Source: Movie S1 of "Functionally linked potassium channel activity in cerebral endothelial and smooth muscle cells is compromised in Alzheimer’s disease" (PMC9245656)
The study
The authors dissect pial (brain surface) arteries from aged male APP23 mice, which overexpress human amyloid precursor protein, and from wild-type littermates. They study pressure-induced constriction, potassium channels and calcium signals in the smooth muscle and endothelial cells.

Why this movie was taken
It is the wild-type control for calcium imaging of arterial smooth muscle; a companion movie shows APP23. The artery, from an 18-month-old mouse, is isolated, pressurized and loaded with the calcium dye Fluo-4-AM (brighter when calcium rises; shown in blue to white). Upper panel: high-speed spinning-disk confocal recording. Lower panel: spatiotemporal map computed from the recording; each column is one active site, event width is spatial spread, length is duration, and colour intensity is relative calcium release. The map is not a live image. The change in its shading between first and last frames is not explained. Printed clock 0.00 to 31.07 s; scale bar 15 µm.

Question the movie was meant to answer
What calcium signals occur in the wall of a wild-type pressurized artery, and where, how often, how widely and for how long?

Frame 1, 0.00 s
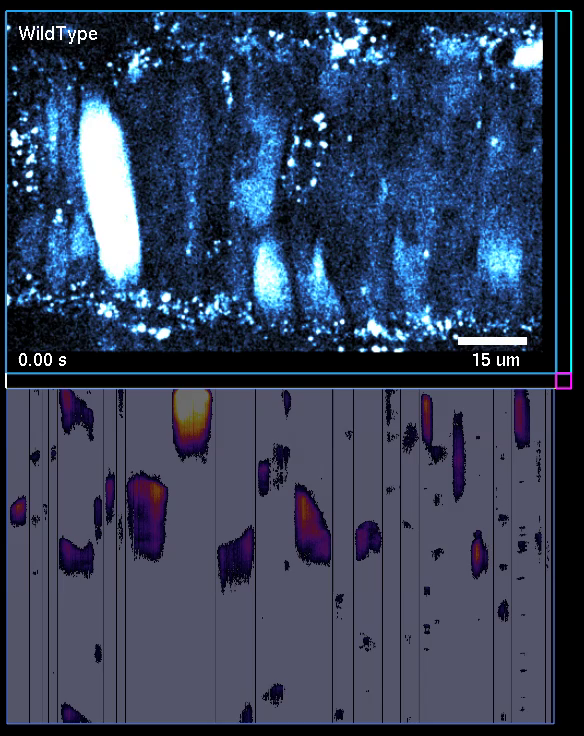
The system is the muscular wall of a small artery from the brain surface, held under pressure as it would be in life. Smooth muscle cells wrap around the vessel, so they lie side by side across its long axis, and their tone sets the diameter and hence blood flow. In such arteries generally, pressure depolarizes the muscle and calcium enters through voltage-gated channels, promoting contraction. Calcium released from the sarcoplasmic reticulum can act in two ways: brief local sparks through ryanodine receptors open BK potassium channels and oppose constriction, while broader waves, often involving IP3 receptors, spread along a cell. Fluo-4 will show which kinds of signal this aged wild-type wall produces.

At the start, activity is unsynchronized. One cell is flooded with calcium along about 40 µm of its visible length, while its neighbours stay dim or only moderately bright, so this rise is confined to a single cell. It is far too broad for a spark and is probably a wave or whole-cell transient already under way. The map, which summarizes the recording, contains both wide, lasting events and tiny, brief ones. The bright specks along the wall edges may be trapped dye or autofluorescence; one frame cannot identify them as sparks.

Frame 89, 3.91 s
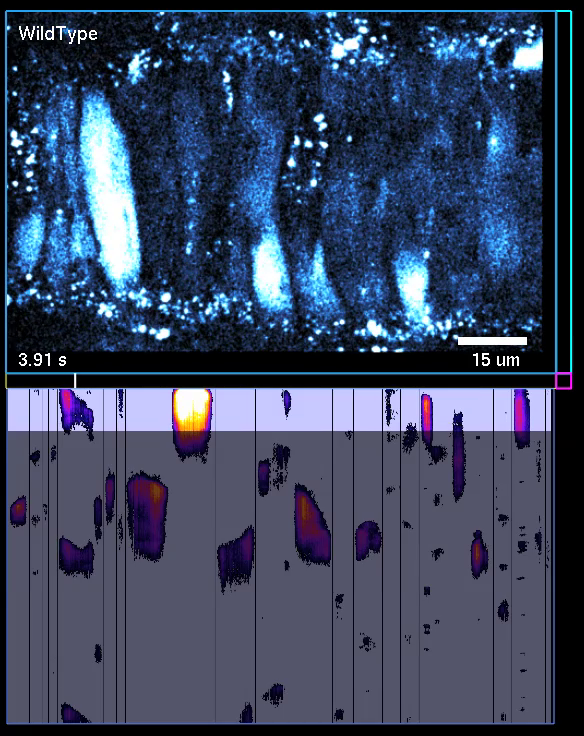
Individual muscle cells fire and recover on their own schedules, and the calcium rise travels within a cell without recruiting its neighbours. In the cell near the right end, the bright zone is first confined to the half nearer the lower wall edge, then runs roughly 25 µm along the cell by about 2 s (around 15 µm/s). The zone where it began has faded by 3.91 s, the mark of a propagating wave. Another cell lights up beside the wall edge by 0.71 s and fills a 15–20 µm stretch by 1.24 s, then stays bright. The large transient saturates the display, which hides its early decline until about 2.7 s; the map, which clips less, shows it falling from about 2 s.

This fast spread and slower recovery suggest regenerative release from the sarcoplasmic reticulum, probably through IP3 receptors with or without ryanodine receptors, followed by pumping by SERCA and the plasma membrane. The movie does not identify the channels. No cell visibly shortens. The map's lightened band advances with the clock, so time evidently runs downward.

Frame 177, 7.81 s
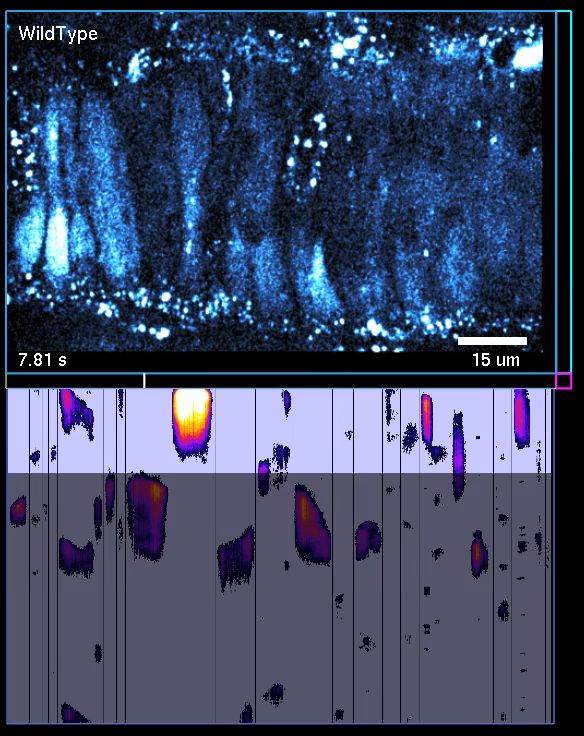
The wall passes from one set of active cells to another, and calcium stays unsynchronized between cells. The flooded cell is still bright at 4.62 s but close to its neighbours' level by 7.81 s; its map event ends at about 6.5 s. Two shorter transients near the lower wall edge fade by about 5.9 s, whereas the tapered cell between them keeps its signal throughout. Recovery is therefore set cell by cell, probably by the balance between continuing release or entry and removal by SERCA and plasma-membrane transport.

Meanwhile, a slender cell two places left of the flooded one lights up in its upper part by 5.3 s, and its lower end rises only from about 6.5 s, to be very bright by 7.81 s. If this is one cell rather than two overlapping ones, the wave crosses roughly 25 µm in 1–2 s, consistent with regenerative store release. The cell end on its left instead fills gradually over about 4 s, so release or entry there builds far more slowly. Toward the right, a weaker wave starts at about 3.9 s and runs roughly 25 µm down to near the lower wall edge by 5.4 s, almost 20 µm/s. The artery does not visibly narrow, so these scattered transients produce no detectable contraction here.

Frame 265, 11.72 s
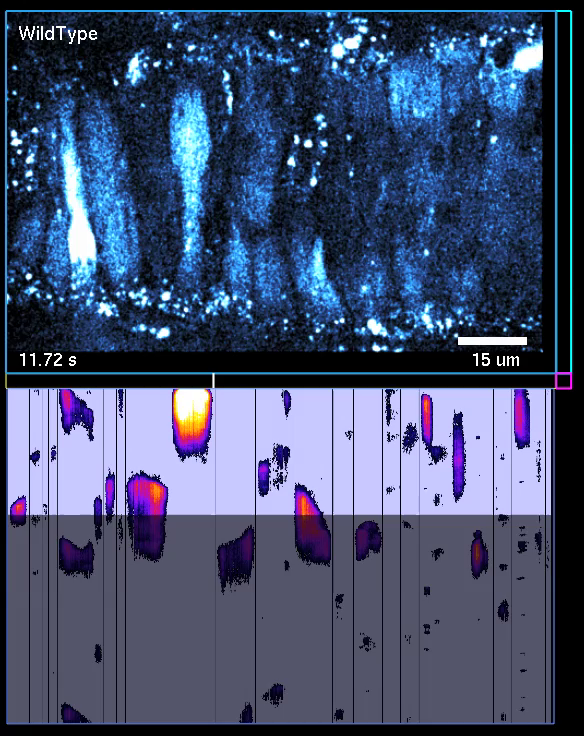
Two more muscle cells fire full waves, starting in their lower halves and running up the cell at different speeds. In the tall cell near the middle of the left half, calcium rises first in the lower half by about 8.1 s, reaches the lower tip slightly later, and fills the whole ~40 µm length by about 9.1 s, so the upward front moves at about 25 µm/s. The starting half then fades first. The slender cell directly beside the flooded one, a different cell from the one that fired upper part first, lights its lower end at about 9 s and extends to ~25 µm by 11.72 s, at about 7 µm/s and still advancing. Diffusion of buffered calcium is too slow for this, which supports regenerative store release; both speeds lie within the 2–30 µm/s reported for intact smooth muscle (PMC3567057). The difference may reflect store loading or receptor sensitivity.

The three slender cells at the left end peak in order, each as its left-hand neighbour passes its peak, and near the upper edge a dim patch at about 8.5 s is followed by brighter ones in several cells to its right between 10 and 11 s. Coupling between cells is possible, but so is chance. The weaker cell to the right that fired near 5.9 s fires again at about 10.3 s. The tapered cell stays on, and the artery shows no visible narrowing.

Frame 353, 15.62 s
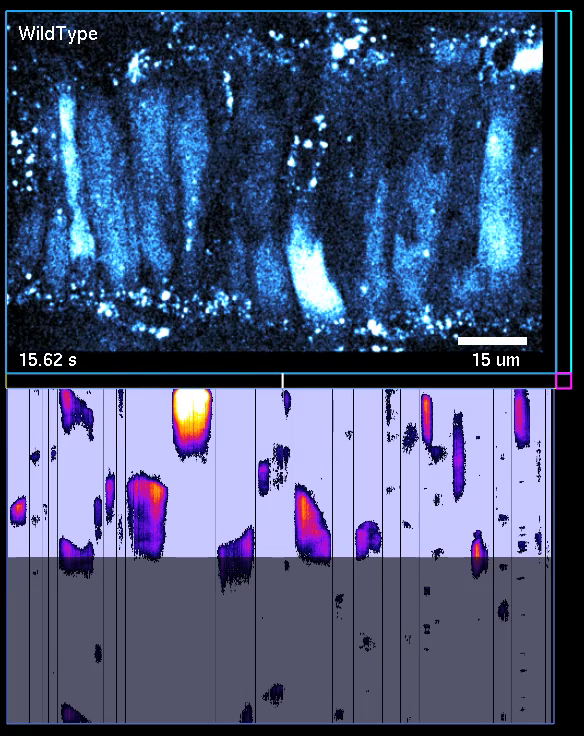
Muscle cells are starting waves from different parts of their length, so no one end serves as the trigger in every cell. A thin cell right of the tapered one ignites mid-length at about 12.3 s and the rise spreads both ways, from about 10 to 20 µm long by 12.96 s (each front roughly 10 µm/s), reaching nearly 40 µm by 14.38 s before fading. Left of the earlier tall cell, a neighbour fires from its upper part at 13.0 s and the wave runs about 35 µm downward by 14.7 s, roughly 20 µm/s. The slow wave in the slender cell beside the flooded one reaches its top at about 13.5 s. At the right end, the lower zone that led the first wave lights again at 13.9 s, a separate upper zone follows at 14.4 s, and the two meet by about 15.0 s. Clusters of sensitive release channels probably set these sites.

The tapered cell, long held at a moderate level, brightens in two steps from about 13.2 s and floods, so it could still release or admit much more calcium. The cell on its left brightens first and fades as the surge peaks; a coupling signal is possible, but most neighbours do not follow. No narrowing of the artery is visible.

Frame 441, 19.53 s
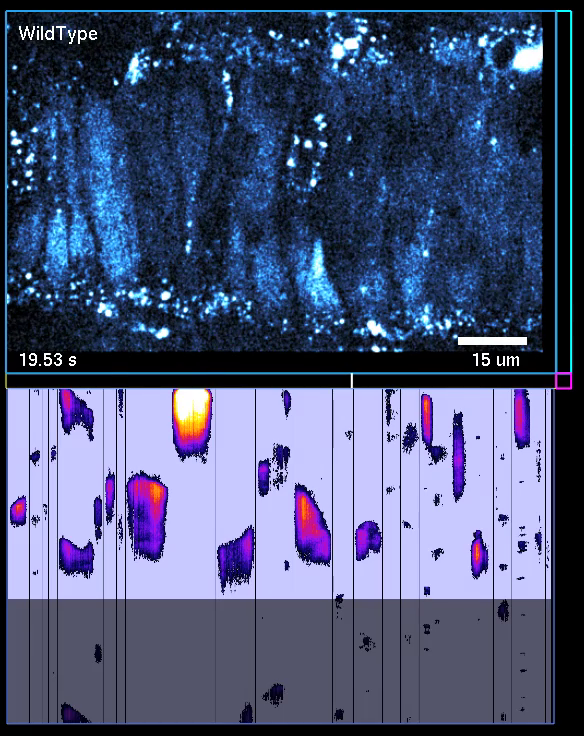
The wall is quietening as most muscle cells clear their calcium faster than new waves arise. The flooded tapered cell declines over about 2.5 s, but only to its earlier moderate level, so its surge was superimposed on a maintained rise or simply on heavier dye loading. The right-end cell falls close to background by 18.28 s. In the slender cell beside the flooded one, the lower end, where the wave began, loses its rise first: by 16 s it keeps about 40% and the top about two thirds. It still looks brighter later only because its resting level is higher. Pumping by SERCA and the plasma membrane, with store release shutting off, probably explains these recoveries; edge specks stay sharp, arguing against lost focus.

New rises are smaller and local. A thin cell brightens by 16.5 s, then the tapered cell's left neighbour peaks at 17.57 s over about 10–12 µm. Further right, a patch about 8 µm long peaks at 18.82 s and is fading by 19.53 s. These are too broad for sparks, which are scored as under 5 µm and 0.4 s in similar arteries (PMC10433456), and may be release that fails to propagate. Their order could reflect coupling or chance. The artery shows no visible diameter change; the lower edge has crept inward by only about 0.2–0.3 µm since the start, a shift that could be a trace of contraction or mere drift.

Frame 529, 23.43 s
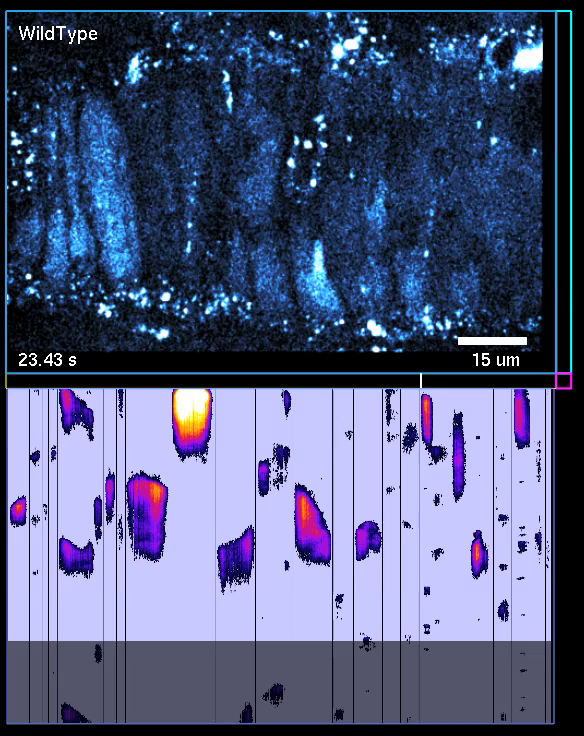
The wall stays in its quieter phase: single muscle cells still release calcium, but the rises stay short and local instead of flooding the cell. Left of the tapered cell, a mid-length patch and a second about 13 µm nearer the lower wall edge are both bright by 20.24 s; the lower one peaks near 20.77 s as the upper fades. This could be a short wave in one cell or firing in two overlapping cells. To the right, the cell that fired near 5.9, 10.3 and 15.3 s rises again from about 21.5 s, more weakly. By 22.19 s a spot about 10 µm nearer the lower edge is brighter; this lies where the patch of 18.82 s was, so it is probably an overlapping neighbour firing next rather than one wave moving on. Both are gone by 23.43 s, when a new patch about 10 µm long has appeared in the thin cell to the left that earlier fired from mid-length, again at mid-length.

The map likewise shows only small, brief events here, and the site that flooded at the start has not fired again. Release probably ignites but dies out, perhaps because stores are refilling or channels are still recovering. The tapered cell keeps its maintained signal, and the artery does not visibly narrow.

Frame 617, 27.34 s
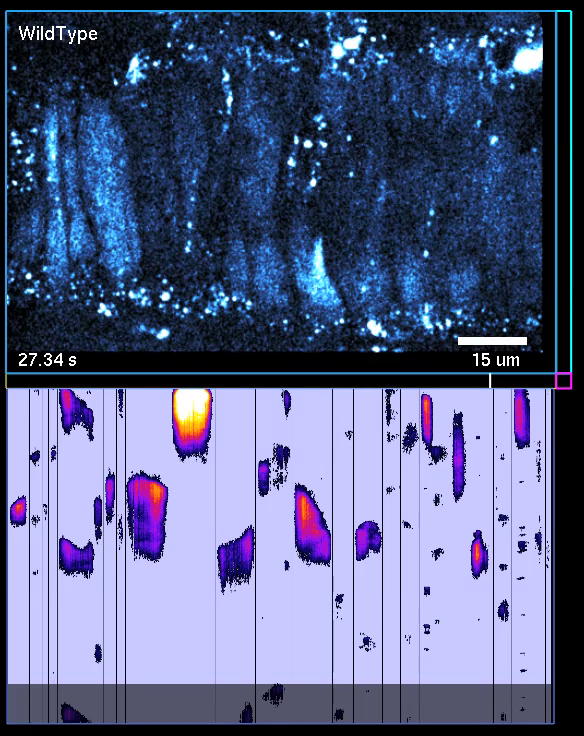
The wall remains in its low-activity phase, but single muscle cells are re-firing and one larger rise begins at the end. The cell left of the tapered one brightens over about 10 µm near the lower wall edge at 24.68 s, dims, brightens again at 26.10 s and dims once more. Release there can apparently recover in about 1.5 s, so slow store refilling or channel recovery is unlikely to explain every short rise; a small local pool of channels firing repeatedly is a plausible alternative.

Further right, a patch near the lower edge peaks at 24.14 s, and a patch of about 10 µm near the upper edge is bright around 24.6 s. At 25.39 s a fainter rise of 10–15 µm appears in the cell that fired near 5.9, 10.3, 15.3 and 21.7 s, so one cell has kept releasing calcium every 4–6 s or so through the lull, though with smaller rises.

By 27.34 s the slender cell two places left of the flooded one lights along about 15 µm of its upper part within 0.7 s. This is the cell that fired at 5.3 s, and it starts again in the same upper part, which suggests a preferred trigger site. The map scores only small events here, and the artery does not visibly narrow.

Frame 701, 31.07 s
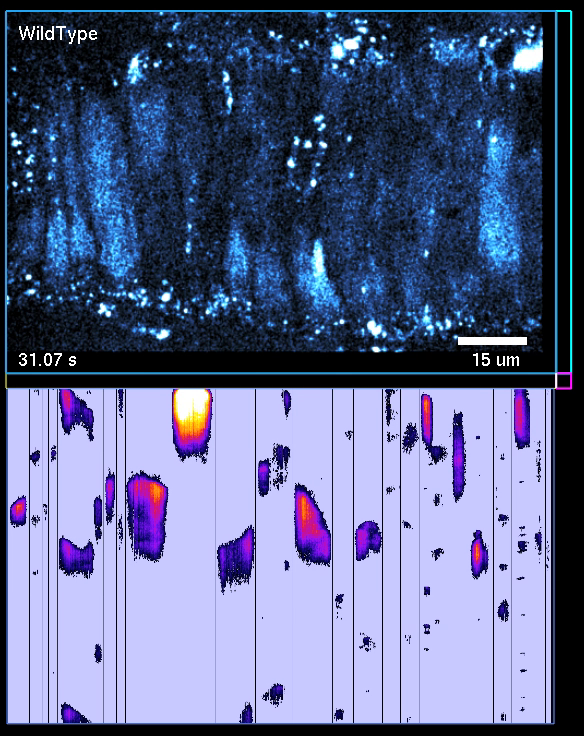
The quiet phase ends with a renewed round of waves, still cell by cell, and cells that fired before start again from the same places. The slender cell two places left of the flooded one peaks in its upper part at 27.96 s, then its lower end brightens by about 28.5 s and stays bright longer, so the wave runs downward as it did in this cell at 5–7 s. At the right end, the lower zone leads once more: about 15 µm is lit by 29.82 s and spreads to about 30 µm by 30.44 s (roughly 20–25 µm/s). Its starting half is dimming by 31.07 s.

The right-end cell has now fired three times, and one map column shows matching onsets near 0, 14 and 29 s. Two intervals of about 15 s may reflect store refilling and channel recovery, although two intervals cannot establish a rhythm.

The tapered cell's left neighbour flashes at 29.82 s, and the next cell along is bright by 30.44 s, by coupling or chance. The cell left of the tall one brightens again near the upper edge, where its wave of 13 s began. The artery does not visibly narrow. Broad, asynchronous, single-cell waves lasting seconds thus dominate this wild-type recording, alongside small events not identifiable as sparks here.

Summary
Smooth muscle cells wrap around this pressurized brain artery, and their calcium helps set tone: global rises promote contraction, whereas in other work local sparks open BK channels and oppose it. Here each cell fires largely on its own schedule. At 0.00 s one cell is flooded along about 40 µm while its neighbours are not; it recovers by about 7 s. Until about 16 s, waves sweep along single cells at roughly 7–25 µm/s, starting from an end, the lower half or mid-length, and the tapered cell surges from about 13.2 s. This speed and the slower recovery suggest regenerative release from the sarcoplasmic reticulum, probably through IP3 or ryanodine receptors, both of which contribute to waves in pressurized rat cerebral arteries (PMC8607693), followed by pumping; no channel was tested. From about 18 to 27 s most rises stay small and brief, as pumping outpaces new waves. Larger waves return at 27.34–31.07 s, starting where the same cells started before. The artery never visibly narrows. The lower wall edge creeps inward by only about 0.2–0.3 µm by 17 s and largely returns, so these scattered waves add up to little or no contraction.

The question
Partly answered. The wild-type wall produces broad single-cell waves (about 15–40 µm, lasting roughly 2–8 s) and smaller rises of about 8–12 µm lasting around a second. They occur in muscle cells across the field, unsynchronized; the frames at 0.00, 7.81 and 15.62 s show different cells active. The map contains roughly 15–20 larger events, most beginning before 15 s, plus many tiny ones, so frequency varies within the recording: the 23.43 s frame is quiet, and 31.07 s shows renewed waves. Sparks in similar arteries are scored as under 0.4 s and 5 µm (PMC10433456); rises that small cannot be separated from noise with confidence here. Map widths have no printed scale, and one artery without its APP23 counterpart cannot show what is typical or altered in disease.

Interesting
First, larger waves largely cease across cells from about 18 to 27 s, and the right-end cell fires near 0, 14 and 29 s. A shared slow drive, such as membrane potential, or similar refilling times could explain this. Yet one cell right of the middle keeps firing, near 5.9, 10.3, 15.3, 21.7, 25.4 and 29 s, with smaller rises during and after the lull, so release is weakened rather than stopped. Confidence is low: it is one lull, and chance is possible. Longer recordings tested against time-shuffled events, with voltage measurement, would help.

Second, cells that fire again start from the same place. The slender cell two places left of the flooded one starts in its upper part at 5.3 and 27.3 s, the right-end cell leads from its lower zone at 0, 13.9 and 29.2 s, and the cell left of the tall one starts at its top at 13 and about 29 s. Each cell may have its own lasting hot spot of release channels. Confidence is moderate, since only three cells repeat clearly and overlapping cells could mislead; sparse labelling of single cells and mapping of release channels would settle it.

Third, the tapered cell's left neighbour peaks locally at 24.68 and 26.10 s without a full wave. A small channel cluster may refire quickly yet fail to recruit the rest. Confidence is low to moderate; faster imaging with IP3-receptor or ryanodine-receptor block, plus a store-calcium sensor, could test it.

